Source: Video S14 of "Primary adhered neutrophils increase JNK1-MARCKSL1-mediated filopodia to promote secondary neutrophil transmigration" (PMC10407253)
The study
The authors perfuse human blood neutrophils over cultured human umbilical vein endothelial cells (HUVECs) and test how MAP kinase signalling in the endothelium affects neutrophil adhesion, crawling and diapedesis (crossing the monolayer).

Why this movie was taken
It belongs to a set of flow assays. HUVECs were treated overnight with TNFα to mimic inflammation. By file order this is the GFP-only control, to be compared with GFP-JNK1 and GFP-JNK2 overexpression. No treatment label is printed, so it could instead be another movie of the set (JNK1, JNK2 or a kinase inhibitor). Single panel, widefield transmitted light in grey; no fluorescence is shown. The elongated cells filling the field are the HUVEC monolayer; neutrophils are added at the start, under flow (0.8 dyne/cm²). Printed clock 00:00 to 14:04 (read as min:s), 72 frames, so about 12 s apart. Scale bar 100 µm.

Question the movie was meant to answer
How many neutrophils attach to this endothelium over about 15 min, and what do they do once attached?

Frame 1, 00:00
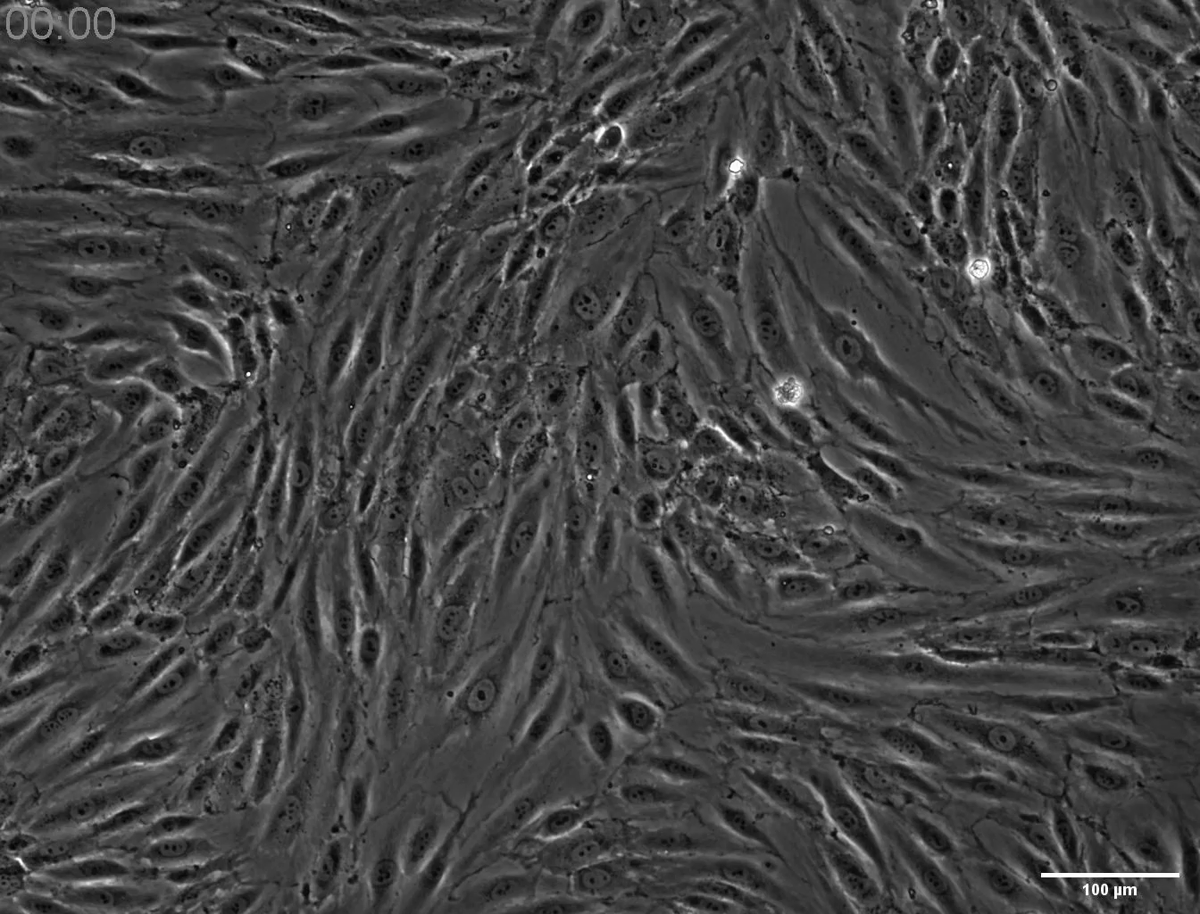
The endothelium here is a confluent HUVEC sheet, inflamed overnight with TNFα and not yet visibly populated by neutrophils. From other work, TNFα acts through NF-κB and MAP kinases, including JNK, to make endothelial cells display E-selectin, ICAM-1, VCAM-1 and chemokines such as IL-8. Selectins slow neutrophils from the flow, chemokines activate their β2 integrins, and integrin binding to ICAM-1 lets them arrest, crawl and cross, mostly at cell junctions. The experiment asks how the endothelium's signalling state sets the number captured and their fate. In transmitted light, a neutrophil on top should look round and bright, whereas one beneath the sheet should look flat and dark.

The HUVECs are spindle-shaped and packed in swirling patches that point in different directions, so they follow their neighbours rather than one flow axis. The elongation fits long TNFα exposure, in which actin remodelling is known to stretch these cells. Nuclei with nucleoli are clear and most borders abut, with no large bare areas. A few bright rounded bodies sit on the sheet: the largest, granular and about 20 µm across, is probably a detaching or dying endothelial cell, while the smaller ones could be early neutrophils or debris. This is effectively the baseline for counting attachment.

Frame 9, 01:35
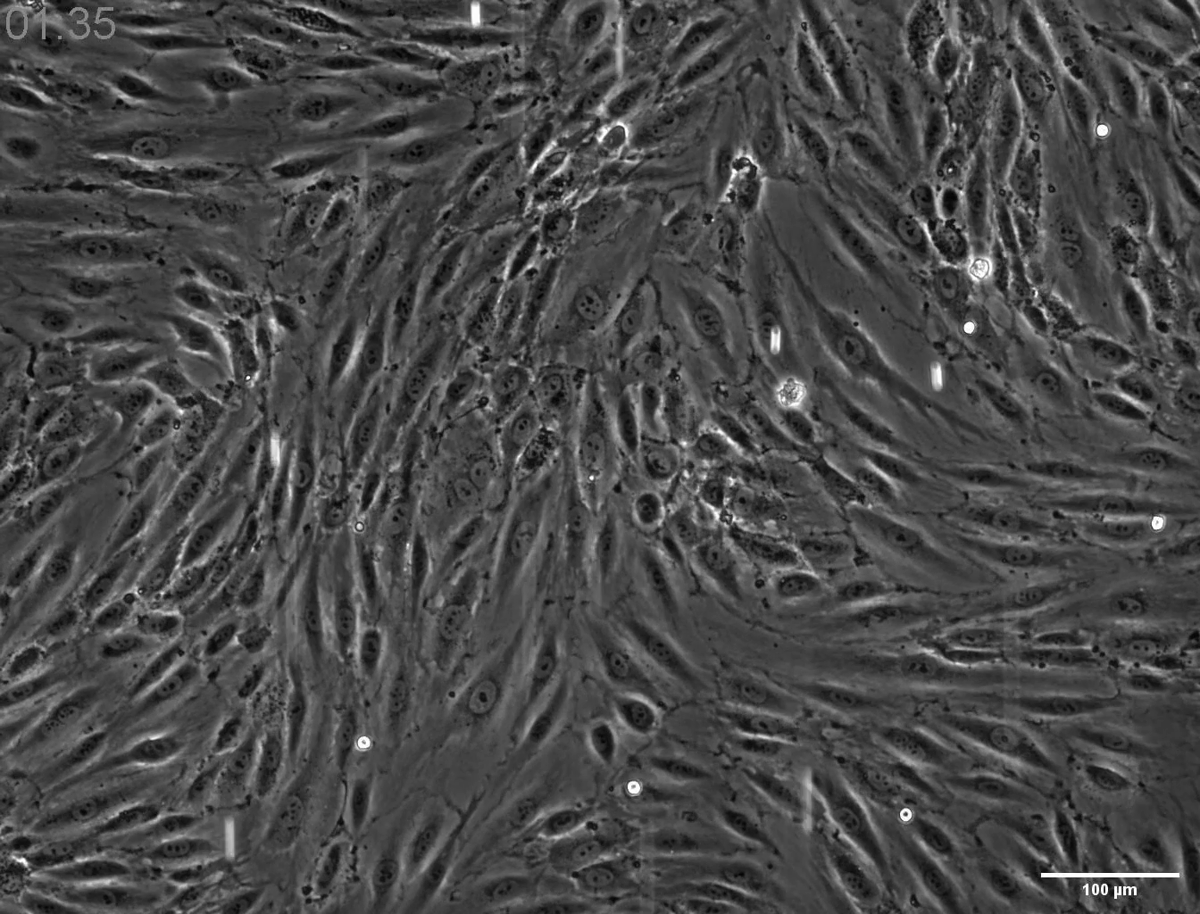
Neutrophils have reached the endothelium, and the first are being captured. None are evident up to 00:59; the first streaks, cells carried past during the exposure, appear at 01:23. Twelve seconds later about six compact, bright cells roughly 9 µm across sit scattered over the sheet without smearing. They are therefore slow or stopped, although one frame cannot separate rolling from firm arrest. The delay probably reflects tubing transit rather than slow adhesion.

The streaks share one axis, which gives the flow direction, while the HUVECs still point several ways. Long, faint streaks are probably fast cells in midstream. Short, bright ones are slower cells near the wall, slowed by the velocity gradient, by brief selectin bonds, or both. Captured cells remain round and none looks flat and dark, so there is no sign of spreading or crossing.

The bright bodies present at 00:00 predate this arrival, so they are unlikely to be perfused neutrophils. One has given way to a dark, blebbed mass, probably a dying endothelial cell.

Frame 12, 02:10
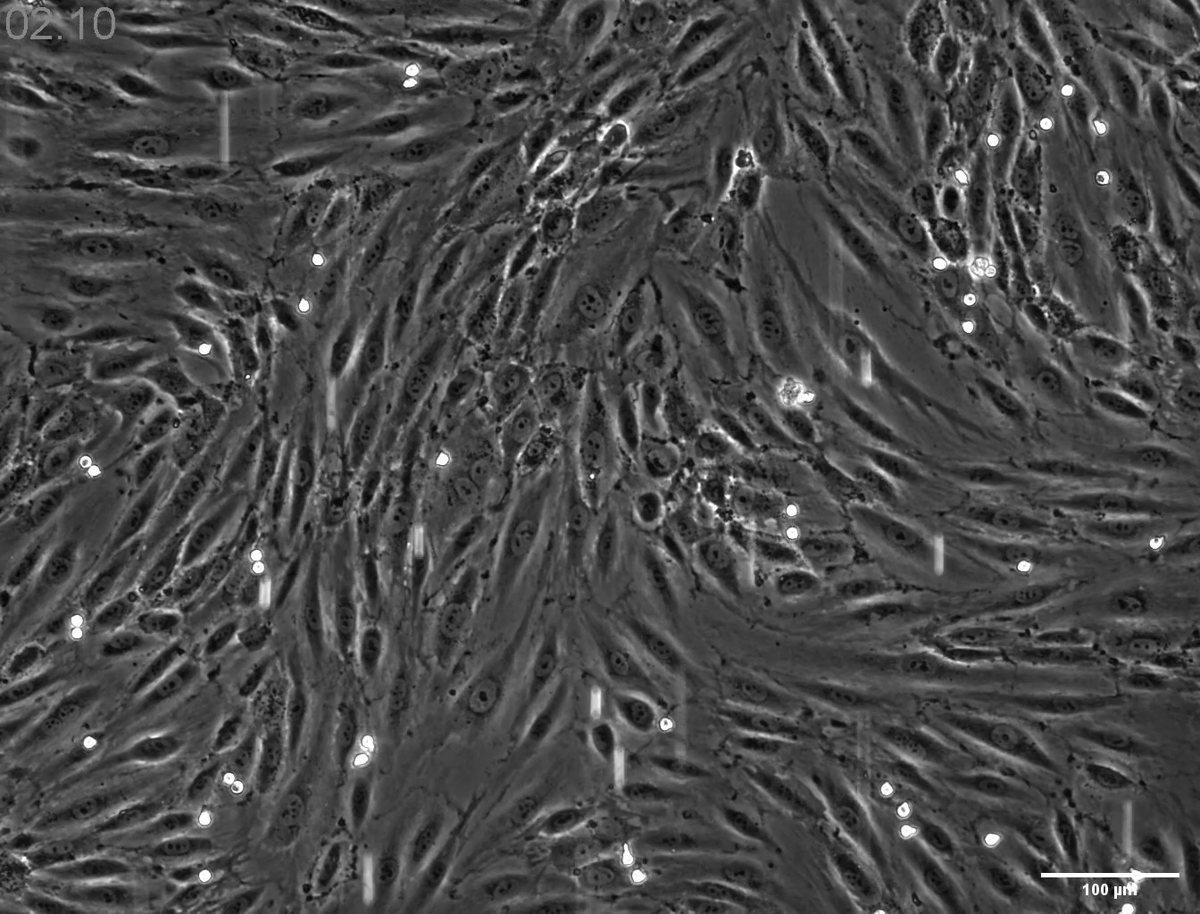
The endothelium is now capturing neutrophils quickly and holding most of them: attached cells rise from about six to roughly 40 in 35 s. Four of the original six stay within about a cell width, which supports firm arrest, presumably through activated β2 integrins on ICAM-1. Another holds until 01:59, then shifts about 15 µm along the flow axis in 12 s. That is too fast for ordinary crawling, so it probably slipped or rolled. The sixth leaves its site by 02:10, by detachment or rolling.

Many neutrophils sit in pairs or short rows, often along the flow axis. In several pairs, one cell attached first and a second later settled beside it. This suggests secondary capture, in which an adherent neutrophil slows a passing one, known to involve L-selectin and PSGL-1. A locally adhesive patch of endothelium could also explain it.

Some arrested cells have become pear-shaped or pointed, probably the start of polarisation. All still look bright, so there is no evidence of crossing yet.

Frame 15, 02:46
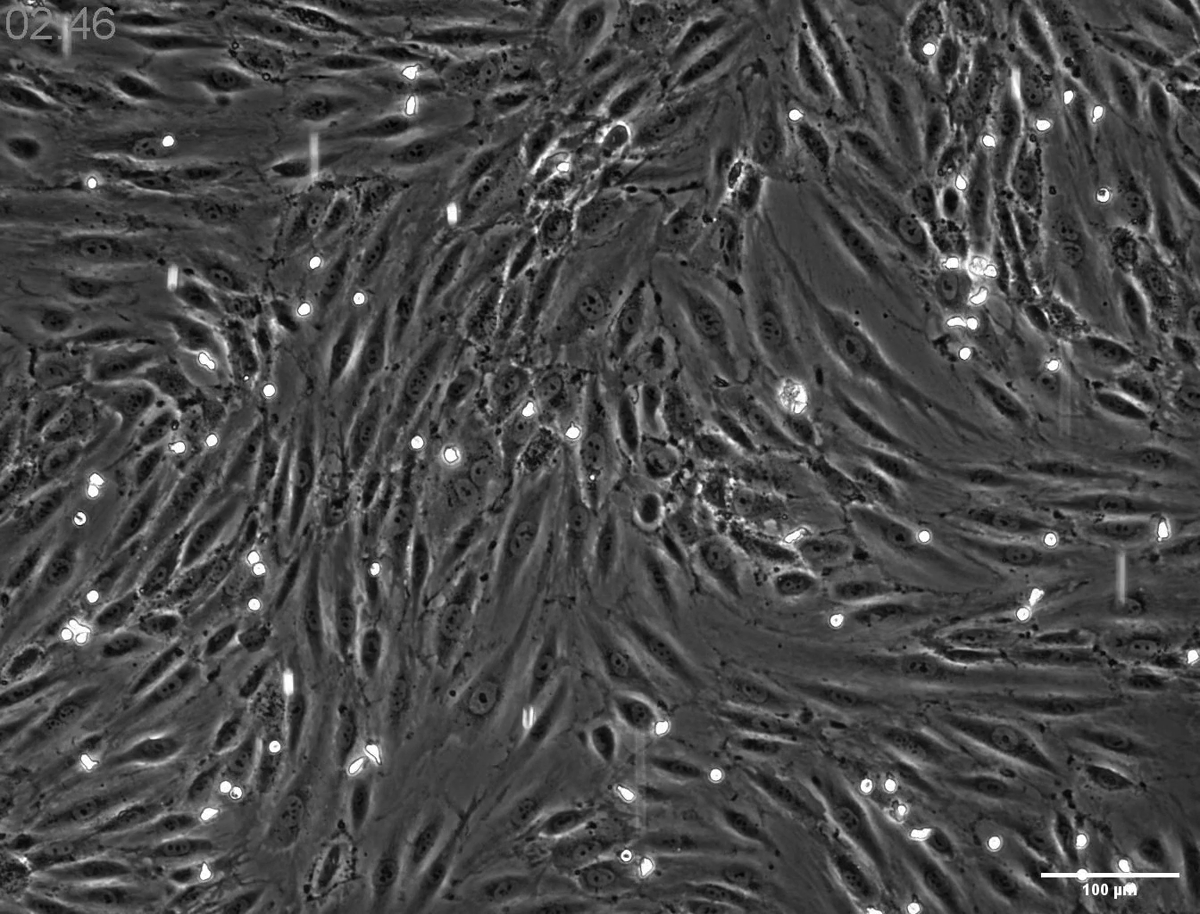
The endothelium is still capturing neutrophils briskly, and those already held are switching from arrest to polarisation and crawling. Attached cells rise from about 40 to roughly 70 in 36 s. Some early arrivals stay within a few micrometres, which fits firm integrin-mediated arrest, while many others are now elongated or wedge-shaped. Chemokine and integrin signals are probably organising actin at a leading edge and myosin at the rear.

One polarised neutrophil lengthens, then shifts about 12 µm along the flow axis, at a speed plausible for crawling. Elsewhere, a newcomer lands against an arrested cell by 02:34, and 12 s later both lie almost 20 µm away in the opposite direction. A shift that fast and shared suggests they slipped together with the flow, so drag still beats some adhesions.

Beside the blebbing body, a row of two neutrophils becomes four, which fits either secondary capture or a sticky patch. Nearly all still look bright, but at the lower right one of the first six captured has pushed a grey lobe out beside its bright body by 02:46. This is the first sign of a neutrophil flattening in part, either spreading on top or starting to enter a junction.

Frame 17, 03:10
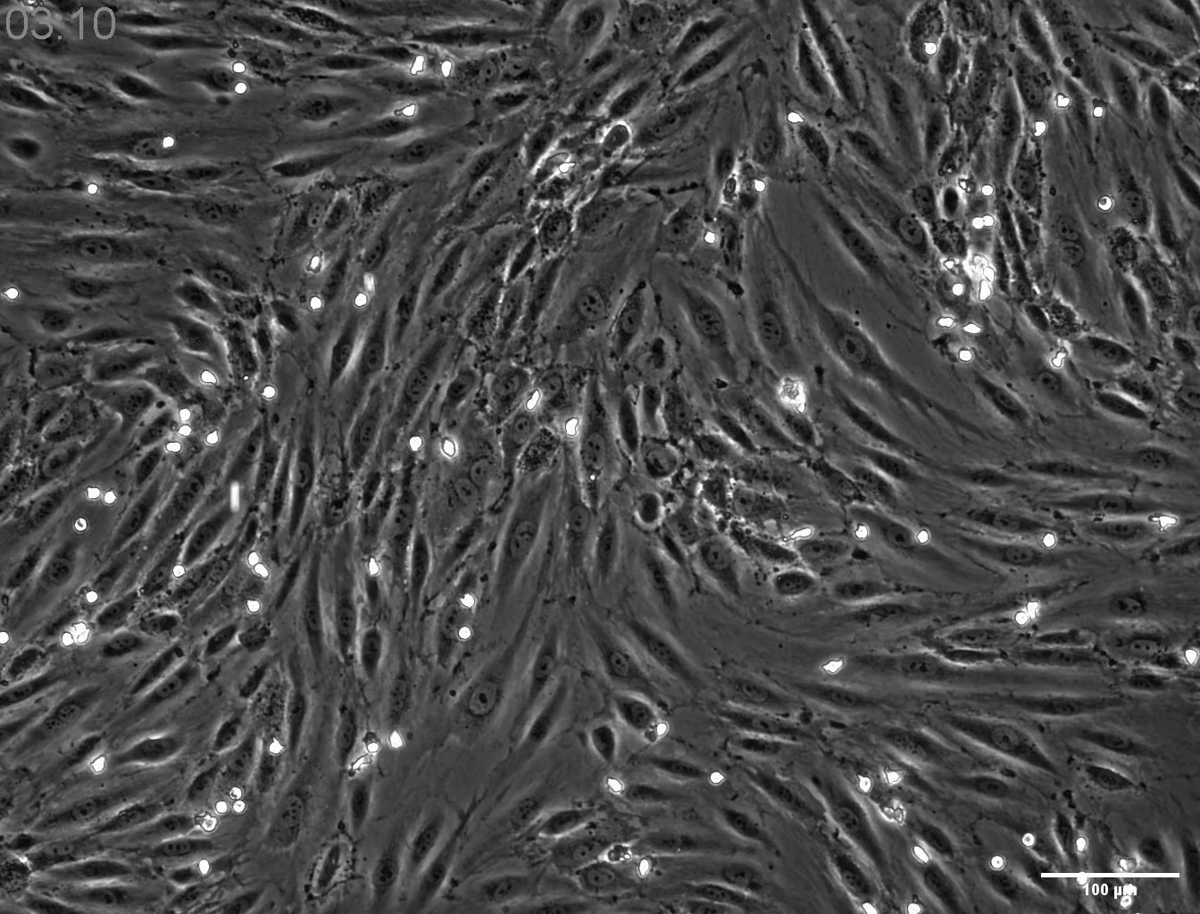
The endothelium keeps capturing neutrophils, with attached cells rising from about 70 to roughly 90 in 24 s, while the first earlier arrivals move beyond polarisation to what looks like entry into the sheet. One neutrophil that was round at 02:46 is wedge-shaped 12 s later without leaving its site, so it changes shape before it travels. Another, already elongated, advances about 13 µm over the interval in two successive steps, as expected of fast crawling. A third covers over 20 µm in the last 12 s, which suggests slipping under drag although it is now elongated.

New cells keep joining existing ones: a neutrophil lands by 02:58, and a second sits directly in line with it along the flow axis by 03:10. This again fits secondary capture, though a sticky patch remains possible.

At the lower centre, a neutrophil still round and bright at 02:46 has a dark lobe beside a shrunken bright bead by 02:58, and by 03:10 it is almost wholly dark and lobed. At least two others are half dark and half bright by 03:10. A dark part growing while the bright body shrinks next to it is what a front slipping beneath the endothelium ahead of the cell body would look like, and bright-to-dark change is a usual score for transmigration (PMC7888707). Thin spreading on top cannot be excluded.

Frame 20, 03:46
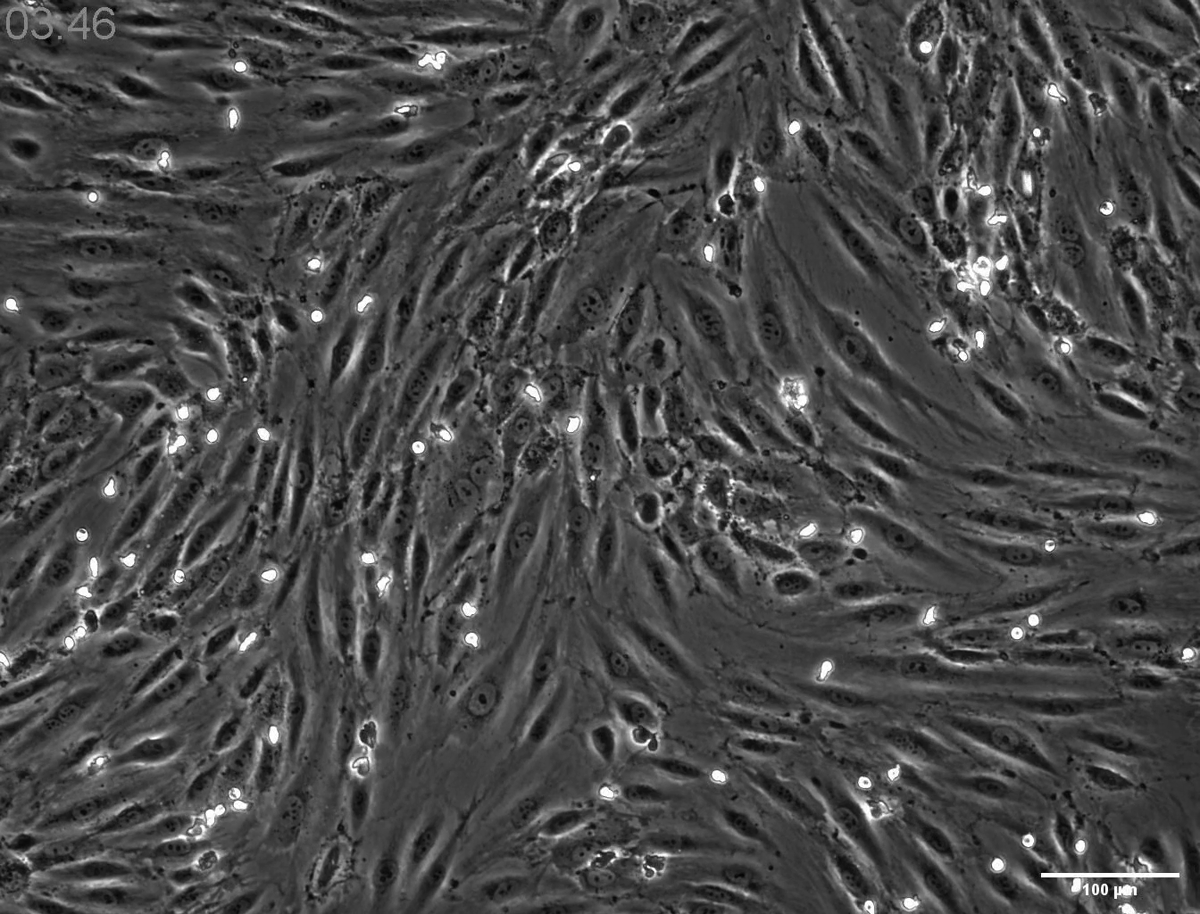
The neutrophil population is turning over more than growing, and several cells finish what looks like entry beneath the sheet. Attached bright cells stay near 90: newcomers still land, while others slip away or dim, so capture and loss now roughly balance.

The most telling change is stepwise. At the lower centre, a neutrophil with a dark lobe beside its bright body at 03:10 is mostly dark at 03:22 and fully dark and lobed by 03:34. A second there is bright at 03:10, half dark at 03:22 and wholly dark by 03:34. Near the upper right, the bright part of another shrinks against a growing dark lobe and is gone by 03:46; this was one of the first six captured, so it took about two minutes. The gradual transfer fits a cell body drawn after its front through a gap, probably a junction opened by ICAM-1 signalling and loosened VE-cadherin. Neither cell death nor the unmasking of an underlying dark cell would explain it well, but spreading thinly on top could.

Polarisation continues above the sheet. A neutrophil that landed round by 03:22 is wedge-shaped at 03:46, almost on the same spot, while an elongated one moves about 20 µm in the last 12 s, probably partly by slipping.

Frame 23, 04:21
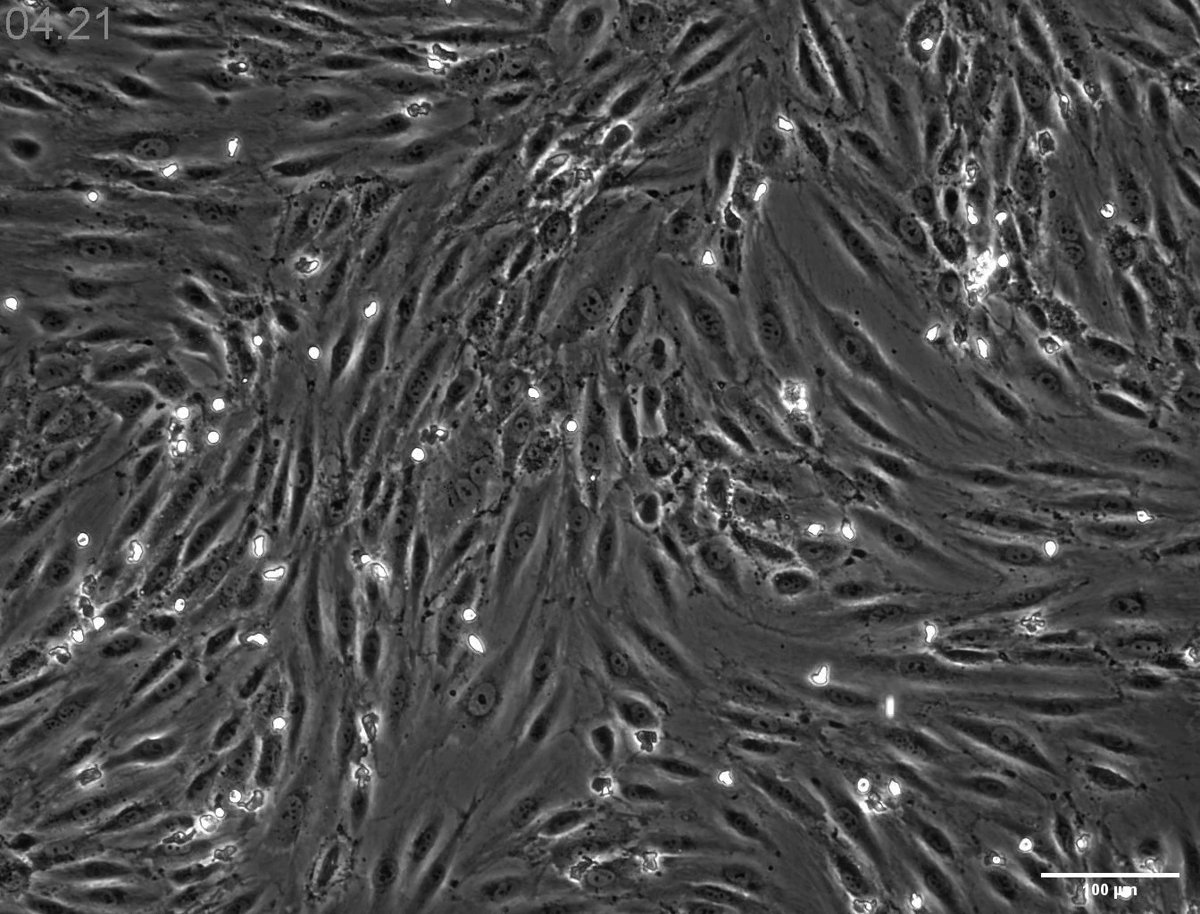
Neutrophils are now moving beyond arrest and polarisation in larger numbers, and candidate crossings are accumulating at scattered sites across the endothelium. Near the centre-left of the sheet, one neutrophil still looks bright at 04:09 but is dark and lobed 12 s later, while its round neighbour stays bright. A general focus change therefore cannot explain the loss. Similar bright-to-dark changes occur near the upper left and lower centre, and another cell combines a bright spot with darker lobes, as expected if part of it has already slipped under. The quick switch probably marks the cell body flattening late in diapedesis, although spreading on top remains possible.

Bright cells appear fewer than at 03:46, although some are still arriving. Because several dim almost in place, the fall partly reflects changed state rather than detachment, and bright cells alone now undercount capture.

Others still polarise above the sheet: one elongated cell becomes a broad wedge within about 10 µm of its starting point, suggesting it is reshaping its front more than travelling.

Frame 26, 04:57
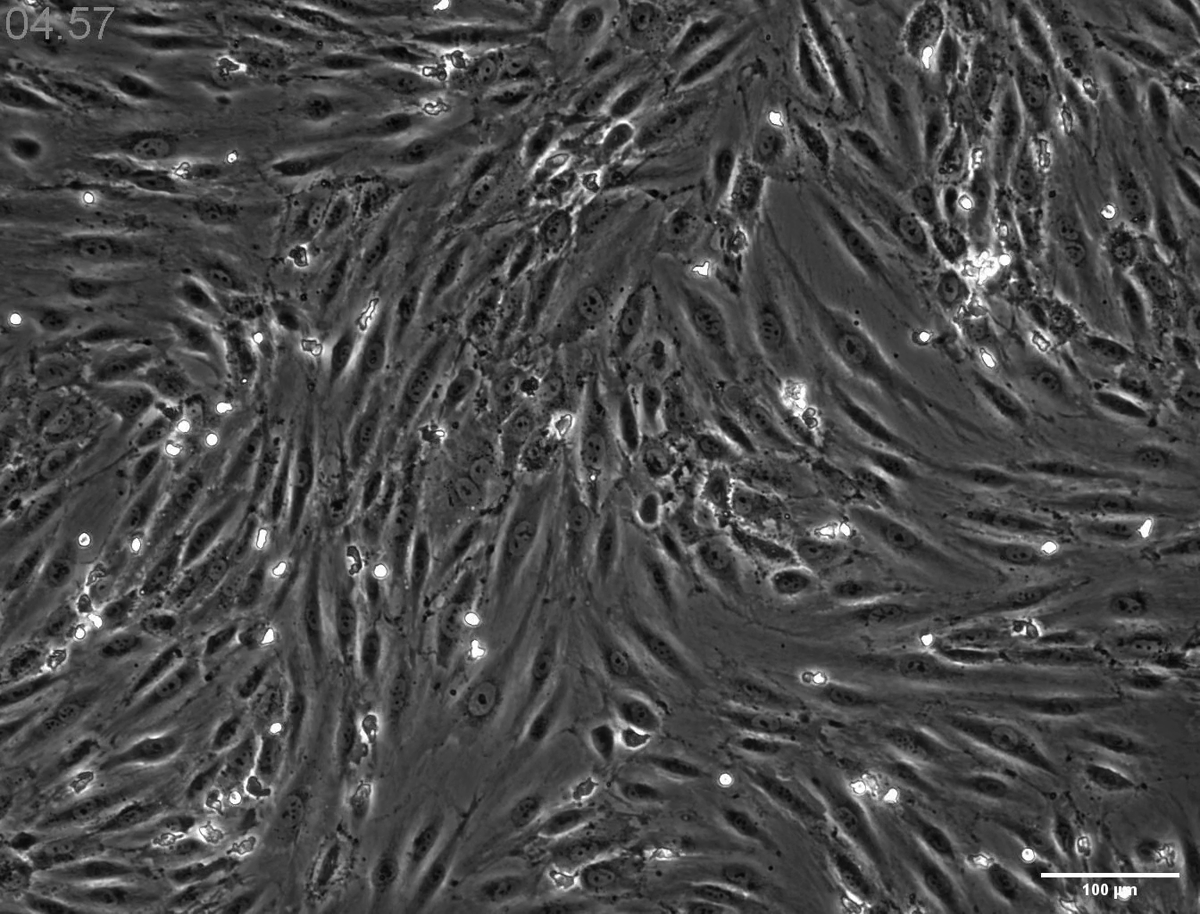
Crossing now seems to be overtaking capture. At the centre-left of the sheet, one of two touching neutrophils turns dark and lobed by 04:33 and stays so to 04:57, while its neighbour only rounds up and stays bright. At the lower left, a broad grey neutrophil darkens in steps over about 24 s, suggesting that it flattens before most of it slips beneath the endothelium. Several others are now grey and outlined, perhaps at that intermediate stage.

At the lower centre, a dim, lobed neutrophil shifts about 14 µm, largely across the flow axis. That implies active motility and argues against death, though not against crawling on top.

Loss by detachment continues: one round neutrophil holds until 04:45, then vanishes without leaving a dark body. Another, still bright, creeps about 9 µm in 36 s, a normal crawling speed.

Passing cells are now rare, so the neutrophil bolus has probably given way to wash buffer, and reduced supply may help explain the falling bright count.

